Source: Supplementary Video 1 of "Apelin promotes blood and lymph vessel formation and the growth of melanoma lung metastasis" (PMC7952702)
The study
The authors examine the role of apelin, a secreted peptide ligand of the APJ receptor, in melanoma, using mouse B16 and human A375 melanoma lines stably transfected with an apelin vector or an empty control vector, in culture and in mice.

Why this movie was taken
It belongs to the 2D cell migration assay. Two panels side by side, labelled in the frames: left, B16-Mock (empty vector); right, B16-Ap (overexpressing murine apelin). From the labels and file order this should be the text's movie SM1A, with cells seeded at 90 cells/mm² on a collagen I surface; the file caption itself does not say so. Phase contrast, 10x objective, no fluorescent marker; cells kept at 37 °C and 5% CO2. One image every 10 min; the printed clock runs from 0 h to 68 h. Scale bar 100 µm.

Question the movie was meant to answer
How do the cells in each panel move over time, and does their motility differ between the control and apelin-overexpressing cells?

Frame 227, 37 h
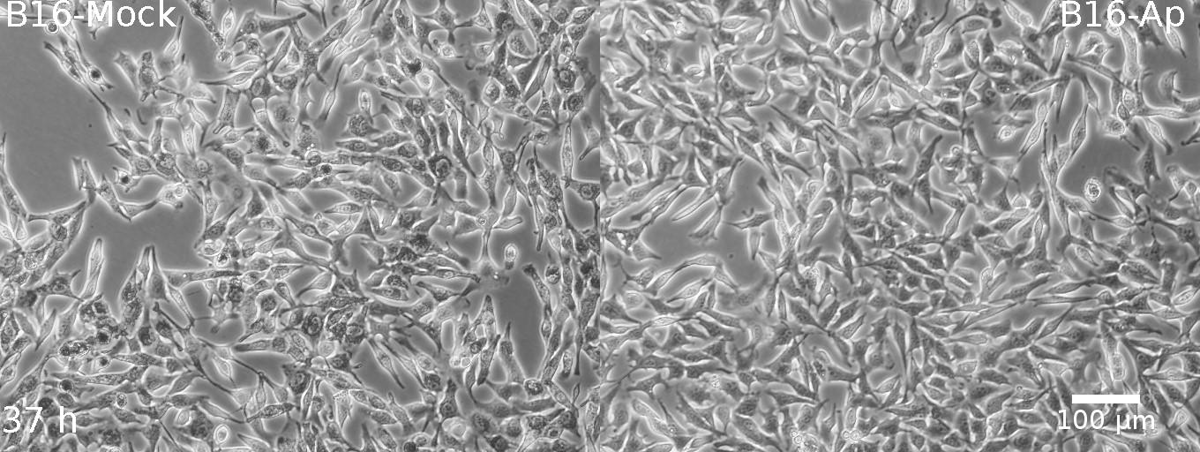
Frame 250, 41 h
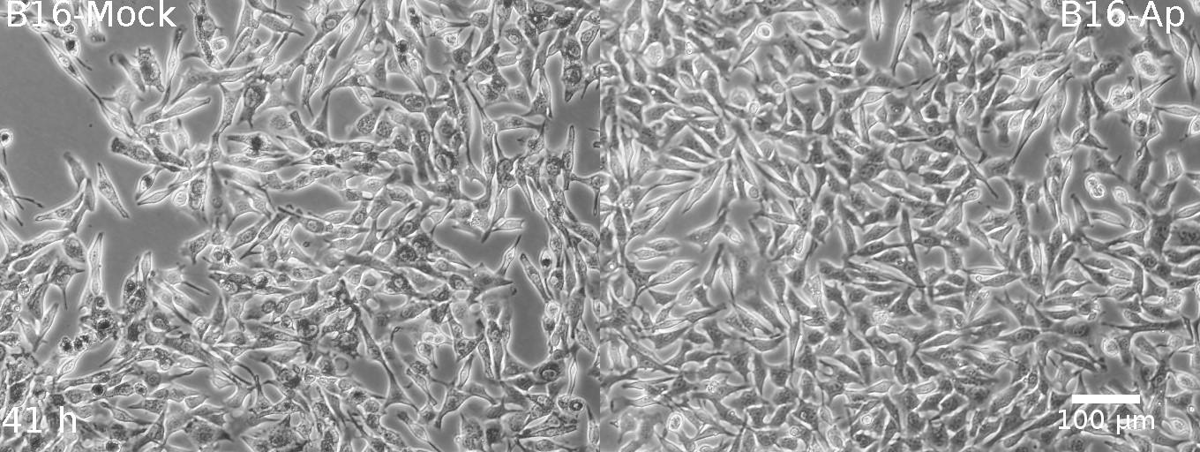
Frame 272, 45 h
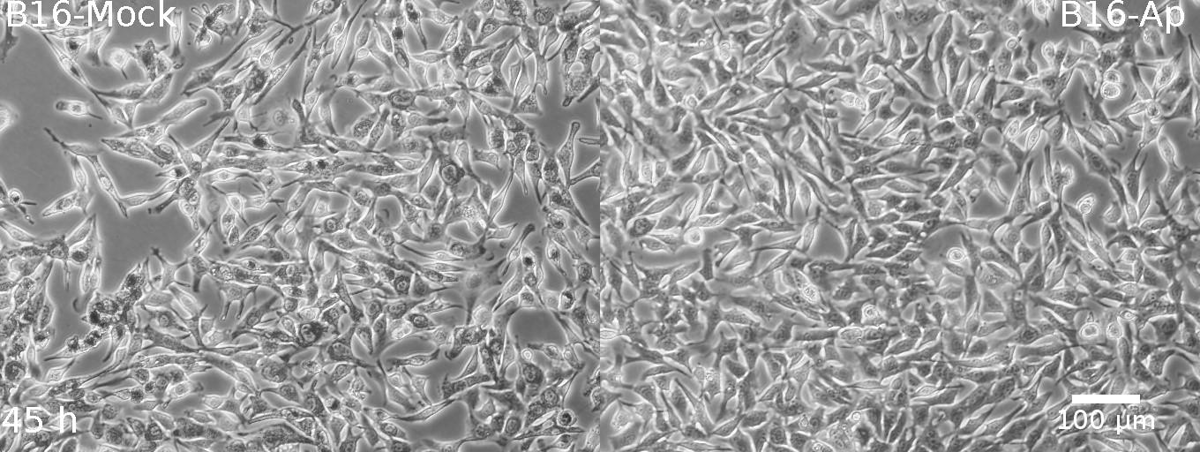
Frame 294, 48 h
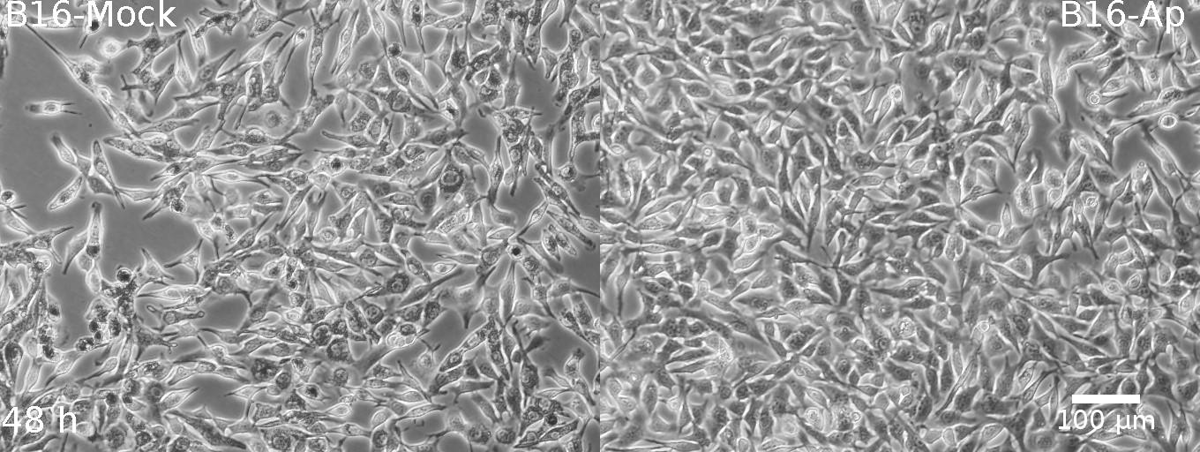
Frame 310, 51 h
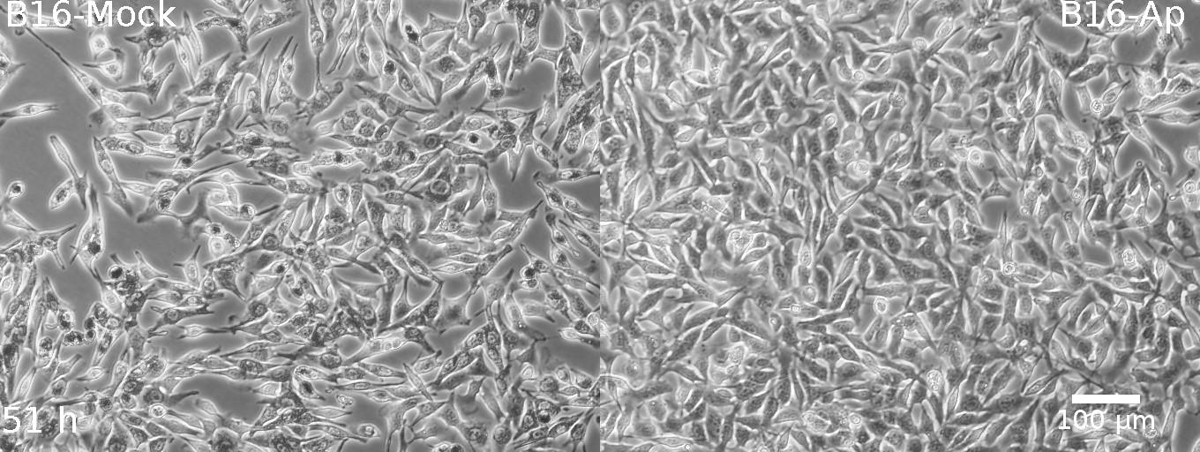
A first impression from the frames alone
Very dark, granule-packed cells accumulate only in the control. Seen: control cells show coarse dark granules around pale nuclei by about 37-48 h. Very dark cells stay few to about 51 h, increase after about 54 h and dot the field by 66-68 h. None comparable appears in the denser B16-Ap layer. Known: B16 cells can make melanin, and pigmentation often accompanies slower growth and differentiation. Inference: the control may enter a pigmented, less motile state that apelin overexpression prevents, or the two stable lines may be clones with different melanogenic capacity. Some compact dark bodies could be dying cells.

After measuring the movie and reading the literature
Control melanoma cells blacken; apelin-overexpressing cells stay pale
In one three-day film, mouse melanoma control cells fill with dark granules, probably the pigment melanin, and some become black bodies, while the apelin-overexpressing line beside them stays pale; with one field of each line, the film cannot say whether apelin is the cause.

B16 melanoma cells can make melanin, and lines derived from them range from black to white. What could not be tested comes first: the film has no absorbance, melanin or death measurement, and one field of one line per side. Both the identity of the dark material and the cause of the contrast are therefore inferred.

The observation holds in 1 of 1 B16 2D films. Against empty background, the apelin panel has no very dark blob in 14 of 14 sampled frames; the control has some in 11 of 14, reaching 18 at frame 381. Against the local mean, the control rises from 0 to 10 at 54 h and 27 at 66 h. Raw grey values agree, and the panels start alike without repeated frames. The contrast is not absolute: at the loosest threshold the apelin panel peaks near 20, and the control count sometimes falls. In a region examined early, granular cells appear by 16-24 h, sooner than first described.

Melanin is the likeliest material (about 80 %). Granules surround pale nuclei in spread cells. In the one cell followed closely, a black mass stays with an elongated body for about 17 h before the cell rounds or breaks up. Round cells in the apelin panel and in A375 are bright instead. DMEM, used here, is reported to melanise B16F10 slightly and A375 not at all, and the A375 film shows no black bodies at the stricter thresholds. Compact balls and clusters may be dying cells or debris.

A difference between two transfected lines is the plainest cause (about 60 %): B16 clones differ in pigment, and passages read do not say how these lines were isolated. Local well conditions (20 %) and an apelin effect on melanogenesis (15 %) remain. No paper linking apelin to pigment was found. Crowding alone fails: the more covered layer is pale.

The less motile state is not supported cell by cell. Flow in dark regions exceeded the control mean in 4 of 4 late frames, a contrast-biased measure, and dark objects drift about 4 um/h net, partly carried. The control panel is slower late but was faster in the first 10 h.

The source paper mentions none of this in the text, Fig 1 or the supplements read. No second B16 2D film allows a repeat. What remains is a caution: in this film, the two B16 lines compared for motility differ visibly in another trait.

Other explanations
Causes of the contrast (with line difference 60 %):
1. Apelin lowers melanogenesis in an autocrine way through APJ: about 15 %. For: only Ap is pale; APJ protein is reported in both lines; APJ coupling to Gi is established knowledge. Against: one line per side, no blockade in culture, very low APJ mRNA, no literature found. Untested.
2. Local well condition (uneven seeding, nutrients, pH) triggers melanisation or stress in Mock: about 20 %. For: one field, dark objects first clustered in the lower left. Against: crowding alone fails, since the Ap layer is more covered (98.8 vs 90.2 % at frame 410) and pale.
3. Other or mixed: about 5 %, including optical or display artefact (under 3 %; raw and two normalised measures agree).
Separate question, nature of the dark bodies: mainly death or debris without melanin, about 15-20 %. For: compact balls, ragged clusters, gaps in Mock. Against: granules precede the steep rise and occur in spread cells; round cells in Ap and A375 are bright. No death dye.

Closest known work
Nearest: PMC8433105 (opened): B16F10 melanises in high-tyrosine DMEM with higher granularity and little growth, A375 does not; hamster Ab cells melanise strongly, shrink and die. Same: medium, B16 vs A375 pattern, granular darkening. Differs: no apelin, no time-lapse, B16F10 only slightly dark. Left as new: only that this B16-Mock field darkens on film and this B16-Ap field does not.
PMC2011041 (opened): B16 clones differ widely in pigment. Differs: in vivo, no transfection.
PMC4147335 (opened): same B16-mock and B16-apelin lines; a caption shows pigmented B16 cells in a lymph node, group not stated in the passage; if from the Ap group it would show the Ap line can pigment. No comparison.
PMC6594928 (opened): states melanin granules hinder invasion mechanically but do not affect migration or proliferation (human SKMEL-188).
PMC9912982 (opened): apelin and APJ knockout in B16/BL6; word search found nothing on melanin or pigment.
Apelin-pigment searches returned no paper linking them.

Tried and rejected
Brightness or display artefact: rejected by raw grey levels, two normalisations and similar starting backgrounds. Crowding alone: rejected, the more covered panel is pale. Death making dark bodies in any late culture: weakened, late round cells in A375 and B16-Ap are bright. Dark cells immobile: not supported. Gradual darkening in place: minimum local ratio near track starts fell from 0.57 to 0.50 over 2 h (median, 50 tracks), but the tracks were chosen by that threshold, so this is weak. Division, lineage and death of dark cells were not measured; a dark-cell count by eye was not made.

